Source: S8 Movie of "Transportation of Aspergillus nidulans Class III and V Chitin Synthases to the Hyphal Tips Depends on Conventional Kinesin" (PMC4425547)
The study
The authors tag two chitin synthases, the enzymes that make cell wall chitin, with GFP and film them in living hyphae. They compare wild type with strains lacking one of two microtubule motors, KinA (kinesin-1) or UncA (kinesin-3).

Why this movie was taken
It shows the class III chitin synthase ChsB in the uncA-deletion strain, as one of a set with matching movies of wild type and the kinA deletion. GFP-ChsB is expressed from the chsB promoter in hyphae grown in glycerol minimal medium. There is one panel and one fluorescence channel, from a wide-field microscope; the display appears to be inverted, so darker means more GFP. What kind of vesicle or compartment any spot represents is not defined. Frames are about 200 ms apart for 60 s, with a clock printed at lower left that appears to be in seconds. Scale bar 5 µm.

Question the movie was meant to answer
Where is GFP-ChsB in a hypha without UncA, and do GFP signals move, in which directions, how often and how fast?

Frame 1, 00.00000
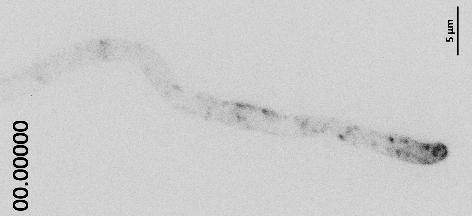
This hypha grows by adding membrane and wall at its tip, where chitin synthases such as ChsB must be inserted into the plasma membrane to spin chitin into the new wall. In filamentous fungi generally, secretory vesicles ride microtubules over long distances, driven toward the tip by kinesins. Actin and myosin take over near the apex, where vesicles gather in the Spitzenkörper; endocytosis just behind it retrieves membrane proteins, and dynein carries cargo back. UncA, a kinesin-3 known to move endosomes along a subset of microtubules, is missing here, so the movie asks whether ChsB still reaches the tip and still travels without it.

At the start, the hypha has ChsB enriched at its apex: GFP is strongest in a compact, rounded accumulation at the very tip, possibly the Spitzenkörper, and stays high along the flanks for about 5 µm behind it. UncA is therefore not strictly required for apical enrichment, though without wild type I can't say whether it is reduced. Further back, the hypha holds scattered ChsB puncta, several near the cortex, that fade with distance. A faint band across the hypha near the bend might be a forming septum, another site of chitin synthesis. Whether any puncta are moving cannot be judged from one frame.

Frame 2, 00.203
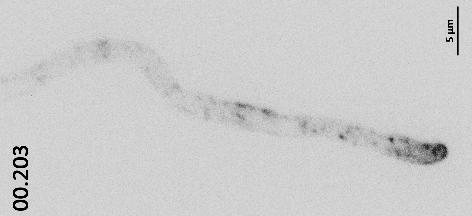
Over this fifth of a second, the hypha keeps its brightest ChsB stores in place. The apical accumulation remains at the tip, and the prominent puncta, both the cortical ones behind the apex and the pair further back, hold their positions. Motors in other fungal hyphae carry cargo at roughly 2-3 µm per second, so a punctum on a fast run should have shifted by about half a micrometre, enough to notice here. These bright puncta are therefore not on such a run at this moment; they may be paused, tethered or docked at the cortex, perhaps at membrane or endocytic sites.

That says nothing yet about transport without UncA, because runs are often brief and separated by pauses, and the fainter ChsB signals change too little above noise to be matched between frames. The faint band near the bend persists, so it is probably a real local enrichment, though still not clearly a septum.

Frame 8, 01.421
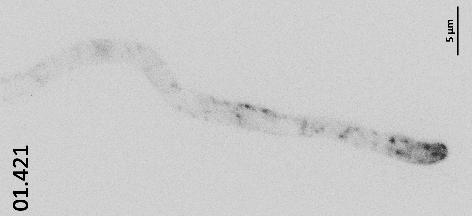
The hypha keeps ChsB concentrated at its apex while some of the material behind it begins to shift. Of the two prominent cortical signals mid-hypha, the one nearer the tip stays put, but the peak of the elongated rear one moves about half a micrometre tipward over 1.2 s, or roughly 0.4 µm/s. That is slow for a motor run; a short creep or a change in brightness among overlapping puncta would look the same. A thin, faint file of ChsB now trails behind this signal along the cortex, possibly carriers aligned on a track, though no single punctum can be followed along it.

The puncta just behind the apical zone mostly hold position, consistent with docking or pausing. Within the apex, the signal is rearranging into different patches, perhaps as vesicles shuffle, but the tip does not measurably advance. No clear long-range run appears yet. The band near the bend now looks like a diffuse patch, which weakens the septum idea.

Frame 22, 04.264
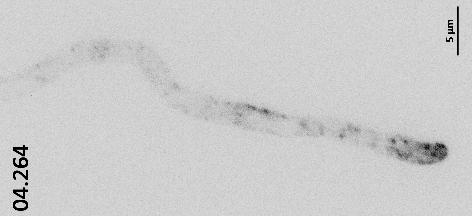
The hypha keeps ChsB at its tip while the rear of the two mid-hypha cortical signals goes on moving slowly tipward. It advances about 0.8 µm more in the first 2.2 s, near 0.4 µm/s as before, then slows to a stop about 1.2-1.4 µm behind the front signal, which stays put. Faint ChsB joins the two, but by 4.3 s they are still separate peaks in a short file along the cortex. A peak that keeps its identity through repeated steps in one direction makes real movement likelier than flicker, though it is well below typical fast motor runs. The material could be a small membrane compartment moving haltingly along a microtubule, or a tubular compartment changing shape; the frames can't separate these.

Behind the apical zone, the strongest cortical punctum fades in place, perhaps through internalization, dispersal or a shift out of focus, while a punctum a few micrometres further back holds. Apical patches keep rearranging without tip advance, as expected over 3 s. No fast run can be followed yet.

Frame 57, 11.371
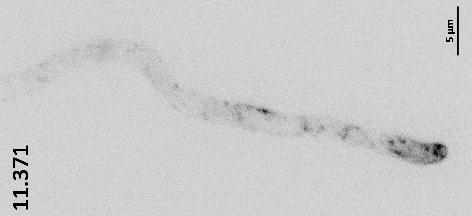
The hypha brings its two mid-hypha cortical ChsB signals together over these 7 s. The rear one pauses about 1.3-1.5 µm behind the front one until about 8 s, then moves tipward again, covering the remaining distance in roughly 2 s at about 0.5 µm/s. By 10.6 s only one compact punctum is left at the front position, and its peak soon reaches about one and a half times that of either signal before, while total ChsB along this stretch of cortex hardly changes. So most of the rear material probably joined the front punctum rather than fading or leaving focus, although a weak remnant stays behind as a tail. The two compartments may have fused or merely come to lie together; the frames can't tell. Stepwise movement with a pause fits slow transport along the cortex, not a fast long-range run.

ChsB puncta between there and the apical zone mostly flicker within fixed clusters, consistent with tethered or paused compartments. Within the apex, patches keep regrouping and end concentrated in the last 1-2 µm, perhaps through vesicle gathering, so the hypha maintains apical ChsB without UncA. The tip still shows no measurable advance. Brief fast runs of faint carriers could be missed.

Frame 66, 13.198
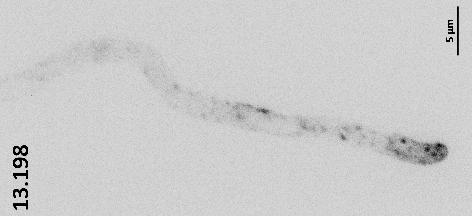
The hypha holds its strong ChsB puncta in place for another 1.8 s, during which a carrier running at 2-3 µm per second would have covered about 4-5 µm. The compact mid-hypha cortical punctum stays put with its faint rear tail, weakening only slightly, so it again looks tethered or paused rather than carried. Its faint signal now traces the edges of a ChsB-poor oval several micrometres long, probably a nucleus or vacuole squeezing the labelled cytoplasm against the cortex; that might make the streak partly a matter of confinement.

Nearer the tip, one cluster loosens from an arc into separate puncta, and one of these strengthens in place. At the rear of the apical zone, one punctum becomes prominent as its neighbours fade, through local exchange or a focus shift. The apex redistributes its signal among small patches but stays enriched, without measurable tip advance. No directed run can be followed.

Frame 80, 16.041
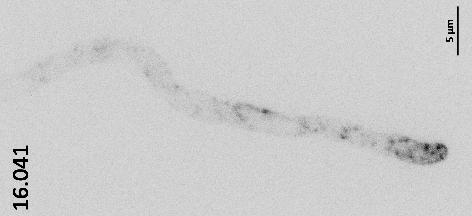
The hypha keeps its strong ChsB puncta anchored for another 2.8 s, long enough for a 2-3 µm per second carrier to cover 6-8 µm, and none makes such a run. The compact mid-hypha cortical punctum fluctuates in strength without leaving its position, as expected of a tethered or paused compartment. ChsB also keeps outlining the poor region beside it, now with a clearer hooked rear edge. That supports a large excluding organelle, though at about 7 µm a vacuole may fit better than a single nucleus.

The cluster nearer the tip re-forms its arc by about 14.2 s and breaks into puncta again by the end, so the loosening I described earlier was a reversible fluctuation, not dispersal. At the rear of the apical zone, the prominent punctum gains a neighbour, then both weaken among smaller patches, probably through local exchange or focus shifts. The apex retains two strong patches near the tip, so ChsB enrichment persists without UncA. Faint, brief runs remain possible.

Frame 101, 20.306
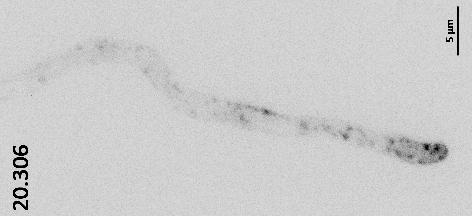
The hypha keeps its main ChsB stores anchored for another 4.3 s, when a carrier running steadily at 2-3 µm per second would have covered about 9-13 µm. The mid-hypha cortical punctum stays put, but by 17.5 s the tail behind it has become a streak again, and it remains one. This form has now come and gone repeatedly at one site, so ChsB probably exchanges locally along a fixed cortical path or tubule.

The hooked edge I took as support for an excluding organelle breaks up within about a second into this streak and a separate inner punctum, so that support weakens, although the region ahead stays ChsB-poor.

Within the apex, two strong patches about 1-2 µm behind the tip keep their places while surrounding signal flickers. They may be longer-lived compartments or vesicle clusters, rather than one central Spitzenkörper. Apical enrichment continues without UncA, but the tip does not measurably advance and no directed run can be followed.

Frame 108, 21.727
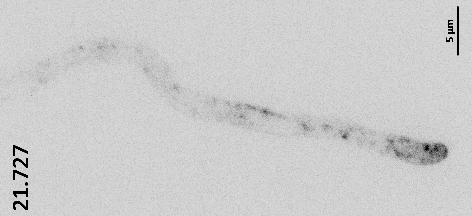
The hypha keeps its main ChsB stores anchored for another 1.4 s, when a carrier running at 2-3 µm per second would have covered about 3-4 µm. The mid-hypha cortical punctum weakens slightly but stays put, while its streak persists on both sides as a thin, nearly straight line. That fits ChsB lying along a fixed track or tubule, though ChsB squeezed between the cortex and a large organelle could look similar. The ChsB-poor region beside it again has a faint far edge, so an excluding organelle remains plausible.

Nearer the tip, the paired signals become dominated by one compact punctum as the other fades in place, with no visible transfer between them. Within the apex, the rear of the two strong patches stays prominent while the front one weakens a little, suggesting local exchange or a small focus change. Apical enrichment continues without UncA, with no measurable tip advance or traceable run.

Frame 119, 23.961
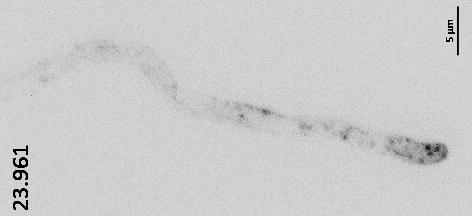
The hypha keeps its main ChsB stores anchored for another 2.2 s, when a carrier moving at 2-3 µm per second would have covered about 4-7 µm. The mid-hypha cortical punctum and its streak hold the same line, while an inner punctum a few micrometres further back sharpens in place, probably through local gathering or a shift into focus.

Nearer the tip, the dominant compact punctum acquires a curved extension about 1 µm long toward the apex. It appears by 22.5 s and persists, and no separate punctum is seen travelling in. An arc at a stationary site fits local exchange, or ChsB on a curved tubule or organelle edge, better than a passing carrier.

Within the apex, the two strong patches give way to a tight group of about three, so vesicle clusters may be dividing or moving into focus. The tip shows no measurable advance, and ChsB stays enriched there without UncA.

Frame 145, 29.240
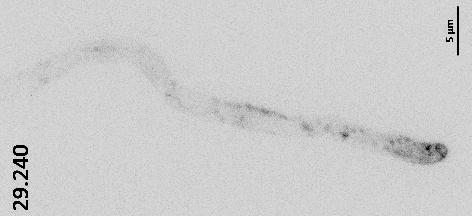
The hypha spreads ChsB tipward along its mid-hypha cortical path during these 5.3 s. From about 26 s a second punctum stands out nearly 2 µm ahead of the main one and then holds there, while the main punctum loses its prominence and the signal between them evens into a longer streak. Nothing can be followed from one site to the other, so this could be slow transfer along a track, a tubule filling or a focus change. The inner punctum behind fades in place, so its sharpening was transient.

Nearer the tip, the curved extension breaks up after about 26 s and leaves the compact punctum where it was, as if the arc were a temporary state of a tethered compartment.

Within the apex, the group of three becomes two strong patches that last to the end, when a thin curved line also shows near the tip on the opposite side. At the foot of the bend, a faint thread of ChsB about 2 µm long shortens from its tipward end and gathers into two weak puncta by 28-29 s. That looks like a small tubule retracting or breaking up more than a passing carrier. At the crest of the bend, another faint punctum creeps about 0.4 µm away from the tip. Tip advance remains undetectable.

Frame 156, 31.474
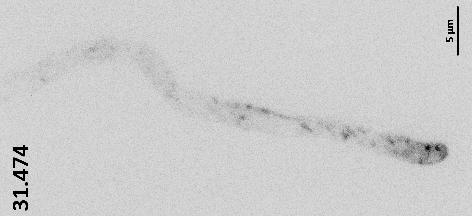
The hypha keeps its main ChsB stores anchored for another 2.2 s, but the mid-hypha cortical streak becomes better connected. Small puncta reappear along it. The punctum nearly 2 µm ahead of the main one strengthens, and at the very end ChsB reaches further tipward from it, almost joining the next cluster. Aligned ChsB over roughly 9 µm fits a shared microtubule track or a tubule better than isolated docking sites. The last extension appears within about 0.4 s, so faint carriers could have moved along it, or the path may simply have come into focus; no punctum can be followed across it.

Nearer the tip, the strongest compact punctum loosens into a small irregular cluster in place. Within the apex, the two patches about 1 µm apart persist. The two weak puncta at the foot of the bend stay near their places at barely visible strength, so they too look held rather than carried onward. Tip advance remains undetectable.

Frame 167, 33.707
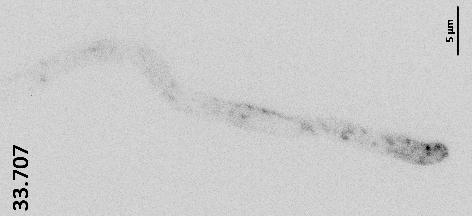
The hypha keeps its main ChsB stores anchored for another 2.2 s, when a carrier running steadily at 2-3 µm per second would have covered about 4-7 µm. The thin line extending tipward from the mid-hypha cortical streak stays on the same path, though its strength varies and it is fainter by the end. A single carrier would have crossed that 2 µm in about a second, so lasting ChsB along a tubule, a track holding several carriers or a cortical edge now fits better than one passing carrier. The small puncta at the rear of the streak fade without visible travel, so the roughly 9 µm alignment was short-lived.

Nearer the tip, the cluster where the line ends becomes diffuse, while the next one stays compact, probably through local rearrangement or focus changes. Within the apex, the rear patch remains strong as the front one weakens again. Apical enrichment persists without UncA, with no measurable tip advance or traceable run.

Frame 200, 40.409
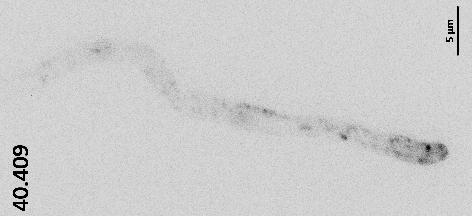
The hypha moves ChsB slowly at the crest of its bend while its main stores nearer the tip stay anchored. From about 35 s a small punctum or short tubule there creeps some 0.7 µm tipward by the end, about 0.1 µm/s, and becomes stronger. That is more than ten times slower than a typical motor run, so it fits a membrane compartment being dragged, drifting or extending better than a travelling vesicle.

The mid-hypha streak and its tipward line stay on the same path, most continuous near 36 s and more broken by the end, while the front of the line draws back about half a micrometre. This favours ChsB along a lasting tubule, track or cortical edge over one passing carrier, though brief runs along it could be missed.

Nearer the tip, the cluster where the line ends tightens by 37 s and loosens again, while the next one condenses into a sharp punctum by about 38 s and holds, probably by local gathering or better focus.

Behind the apex, ChsB increasingly outlines a paler interior, possibly the cortex around an excluding organelle. Within the apex, the rear patch persists while the front one briefly strengthens near 39.4 s, so the rear store is the more stable. Apical enrichment persists without UncA, with no measurable tip advance.

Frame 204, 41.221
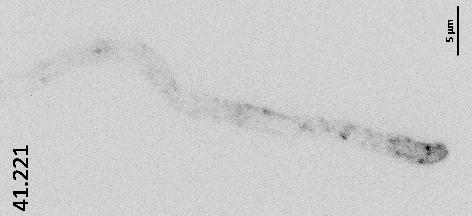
The hypha keeps its main ChsB stores anchored for another 0.8 s, when a carrier running steadily at 2-3 µm per second would have covered about 2 µm. The mid-hypha cortical punctum stays put, and the thin line running tipward from it is again continuous to the next cluster, after varying in strength from frame to frame. No punctum advances along it, so the line still fits a lasting tubule, track or cortical edge. A faint edge on the far side of the neighbouring ChsB-poor region also returns, keeping an excluding organelle plausible.

Nearer the tip, the sharp punctum weakens and a short arc shows beside it by 40.8 s, leaving a small irregular cluster. This repeats the earlier reversible change at that site, probably through local exchange or focus. Within the apex, the rear patch holds its place but stands out less. ChsB stays enriched there without UncA, with no measurable tip advance or traceable run.

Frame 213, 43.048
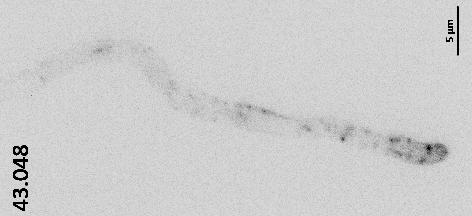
The hypha keeps its main ChsB stores anchored for another 1.8 s, when a carrier running steadily at 2-3 µm per second would have covered about 4-5 µm. The line tipward of the mid-hypha cortical punctum breaks up, and for under a second a small punctum shows about 2 µm ahead of it. That punctum holds its place before the line becomes continuous again. Discrete ChsB pausing on the line would fit carriers on a track, but a beaded tubule or focus changes would look similar.

Nearer the tip, the compact punctum persists with its short arc beside it, the same reversible state as before. At the rear of the apical zone, about 6 µm behind the tip, ChsB puncta strengthen along one flank by the end with no visible arrivals, perhaps by local gathering at the cortex, possibly at endocytic sites. Within the apex, the rear patch stands out again, so its weakening was transient. ChsB stays enriched there without UncA, with no measurable tip advance or traceable run.

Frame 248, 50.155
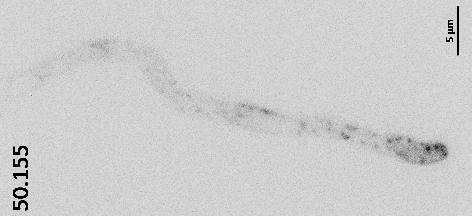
The hypha keeps moving ChsB slowly near its bend while its stores nearer the tip stay within about half a micrometre over 7.1 s. At the crest, the strengthened punctum creeps about 0.3 µm further tipward until about 47 s, then ChsB separates into two, and one part heads back away from the tip at roughly 0.2-0.3 µm/s, some 0.6 µm by the end. Slow movement that reverses fits a compartment pulled both ways or a tubule extending and retracting. At the foot of the bend, a faint elongated signal drifts about half a micrometre rearward, and near 49 s a new weak punctum appears behind it.

At the apex, the rear patch persists, but by the end one or two patches ahead of it strengthen, so ChsB is concentrated along one side of the last 2 µm. Puncta on the opposite flank and at the rear of the zone fade, so the earlier flank strengthening was transient. Nothing visibly crosses between these sites, so local clustering, exchange with the membrane or focus changes are all possible.

The line tipward of the mid-hypha punctum lasts until about 48 s, then becomes faint. Nearer the tip, the compact punctum weakens, shifts about 0.4 µm tipward and broadens by the end. Apical enrichment persists without UncA, with no measurable tip advance.

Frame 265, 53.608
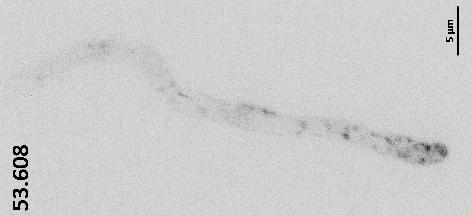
The hypha gathers ChsB at the foot of its bend during these 3.5 s. A weak punctum there slides about 0.3 µm tipward, near 0.1 µm/s, while the elongated signal just ahead of it shifts rearward and loses its own peak. By the end the two have come together as a short, stronger streak. This slow convergence resembles two small compartments joining, though a short tubule contracting would look similar; it is far too slow for a motor run. At the crest of the bend, ChsB continues creeping away from the tip.

The mid-hypha punctum and streak hold their line. Nearer the tip, the broader cluster condenses by about 52.4 s into a compact punctum within about 0.2 µm of its earlier site, so its small shift was temporary. On the same flank as the apical patches, puncta about 6 and 8 µm behind the tip become more distinct.

Within the apex, the rear patch persists while the patches ahead of it become less distinct. Puncta reappear on the opposite flank, so the one-sided concentration was temporary, perhaps through vesicle regrouping, membrane exchange or focus changes. Apical enrichment persists without UncA, with no measurable tip advance.

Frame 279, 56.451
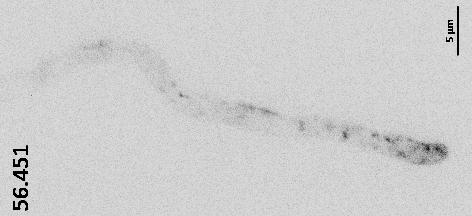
The hypha keeps its main ChsB stores anchored for another 2.8 s, when a carrier running steadily at 2-3 µm per second would have covered about 6-9 µm. At the foot of the bend, the joined signal finishes condensing into a compact punctum that moves no further than about 0.2 µm and strengthens slightly. ChsB there is therefore probably collecting in a paused or tethered compartment, rather than being caught at the start of a fast run.

The mid-hypha punctum keeps its peak until about 56 s and then loses prominence as ChsB evens out along the same cortical line. This repeats its earlier switching and still fits local exchange along a track or tubule. Nearer the tip, the compact punctum stays put, and the two flank puncta about 6 and 8 µm behind the tip strengthen without moving, with no visible arrivals.

Within the apex, two patches about 1 µm apart stand out near the tip while the punctum on the opposite flank fades, so the regrouping continues around a stable enrichment. ChsB remains at the tip without UncA, with no measurable tip advance or traceable fast run.

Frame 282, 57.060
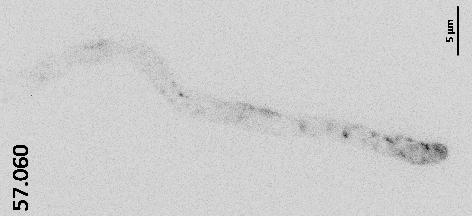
The hypha keeps its main ChsB stores anchored for another 0.6 s, when a carrier running at 2-3 µm per second would have covered about 1.2-1.8 µm. The punctum near the bend, the mid-hypha cortical streak and the compact punctum nearer the tip all hold their positions, so they still look paused or tethered. The streak becomes a little more weighted toward its front end, but that is within its usual switching and no punctum moves along it.

Within the apex, the rear of the two patches persists, while the front one loses its sharp peak and merges into a more diffuse signal filling the last micrometre. Vesicles may be spreading out there, or the patch may have slipped slightly out of focus; the change is too brief to show delivery to the membrane. Apical enrichment persists without UncA, with no measurable tip advance or traceable run, although faint, brief runs could still be missed.

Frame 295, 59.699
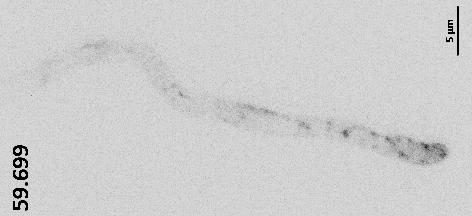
The hypha ends the minute with its main ChsB stores still anchored: over these last 2.6 s, a carrier running steadily at 2-3 µm per second would have covered about 5-8 µm. The mid-hypha streak holds its line, and faint ChsB again reaches tipward toward the next cluster, which broadens by the end without a visible arrival. The compact punctum nearer the tip and the two flank puncta about 6 and 8 µm behind the tip stay put, while the one at the foot of the bend holds with only a slight weakening.

Within the apex, the rear patch persists with a short tail along the cortex pointing away from the tip, and the diffuse signal ahead of it becomes patchier. A punctum on the opposite flank strengthens again, probably through local regrouping or focus changes.

Over the minute, then, ChsB stayed enriched at the tip without UncA, so this motor is not essential for that enrichment. What I could trace was slow: shifts of about 1-3 µm at roughly 0.1-0.5 µm/s, in both directions. I followed no fast run, whereas the matching wild-type hypha shows a few, in both directions at about 1.5-2 µm/s. One hypha of each can't establish that UncA causes the difference, and faint or brief runs could be missed here.

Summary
A hypha extends by delivering membrane and wall-making enzymes to its tip. In fungi generally, microtubule motors carry cargo over long distances, actin and myosin act near the apex, and endocytosis recycles membrane proteins. Here, without UncA, the hypha kept GFP-ChsB concentrated at its apex for the whole minute, although overall signal fell by up to a third, probably largely through bleaching. The rounded apical accumulation at 0 s regrouped into changing patches, and from about 17 s a patch roughly 2 µm behind the tip was the most persistent. Further back, ChsB sat in puncta that mostly held position or moved slowly. Mid-hypha, the rear of two cortical signals moved 2.5 µm tipward in two steps, with a pause between, and joined the front one by about 10.6 s. ChsB then spread along the same line, with a second punctum nearly 2 µm ahead from about 26 s. At the crest of the bend, ChsB crept rearward, then tipward (35-47 s), then partly rearward again; at its foot, two faint signals came together at 50-54 s. The tip did not measurably advance, which slow growth could explain over one minute.

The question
Partly answered. GFP-ChsB is at the apex, in cortical and inner puncta, and along a mid-hypha cortical line. Signals do move, but those I could follow were slow: the mid-hypha punctum at about 0.4-0.5 µm/s while moving (0-3.7 and 8-10.4 s), and signals near the bend at about 0.1-0.3 µm/s, tipward and rearward. Only a handful of such movements occurred in the minute, too few for a frequency. I followed no run at 1.5-3 µm/s. The matching wild-type hypha shows a few faint runs both ways at about 1.5-2 µm/s, and equally clear ones should mostly have been detectable here. The kinA-deletion movie shows no convincing fast run either, but its signal behind the apex is too weak to rely on. This does not show that transport is absent or that UncA causes the difference: each movie is one hypha, and faint, brief or out-of-focus runs could be missed. UncA is not essential for apical enrichment. In other work, kinesin-1 carries ChsB vesicles toward the tip (PMC10163080), while kinesin-3 drives tipward early endosome movement (PMC9802684), which fits enrichment persisting here.

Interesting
1. Two mid-hypha ChsB signals join, and ChsB later spreads along the same path (0-10.6, 26-31 s). The convergence is fairly certain; whether membranes fuse is not. It could be trans-Golgi cisternae meeting, slow carriers on one microtubule, or a tubule contracting between the cortex and a large organelle. Test with Golgi, tubulin and vacuole markers, plus microtubule depolymerization.

2. The apex holds a lasting patch about 2 µm behind the tip (29.2, 43.0 s) while nearby signal regroups. In the study's movie of ChsB at the Spitzenkörper, a compact spot sits at the very tip instead, so this patch may be a vesicle store, an endocytic site or a Golgi cisterna. I am moderately sure that it persists, unsure of its identity. Test with FM4-64, actin, exocyst and Golgi markers, and photobleaching recovery.

3. A compact punctum about 11 µm behind the tip stays within about half a micrometre of one site all minute despite shape changes. In other A. nidulans hyphae, about 95% of internal ChsB puncta carry a trans-Golgi marker, and ChsB stays there for about a minute before returning to the tip (PMC5880334). A trans-Golgi cisterna is therefore the likeliest identity, unproven here. Test by co-imaging Golgi and endosome markers in wild type and the mutant, with z-stacks to exclude focus changes.

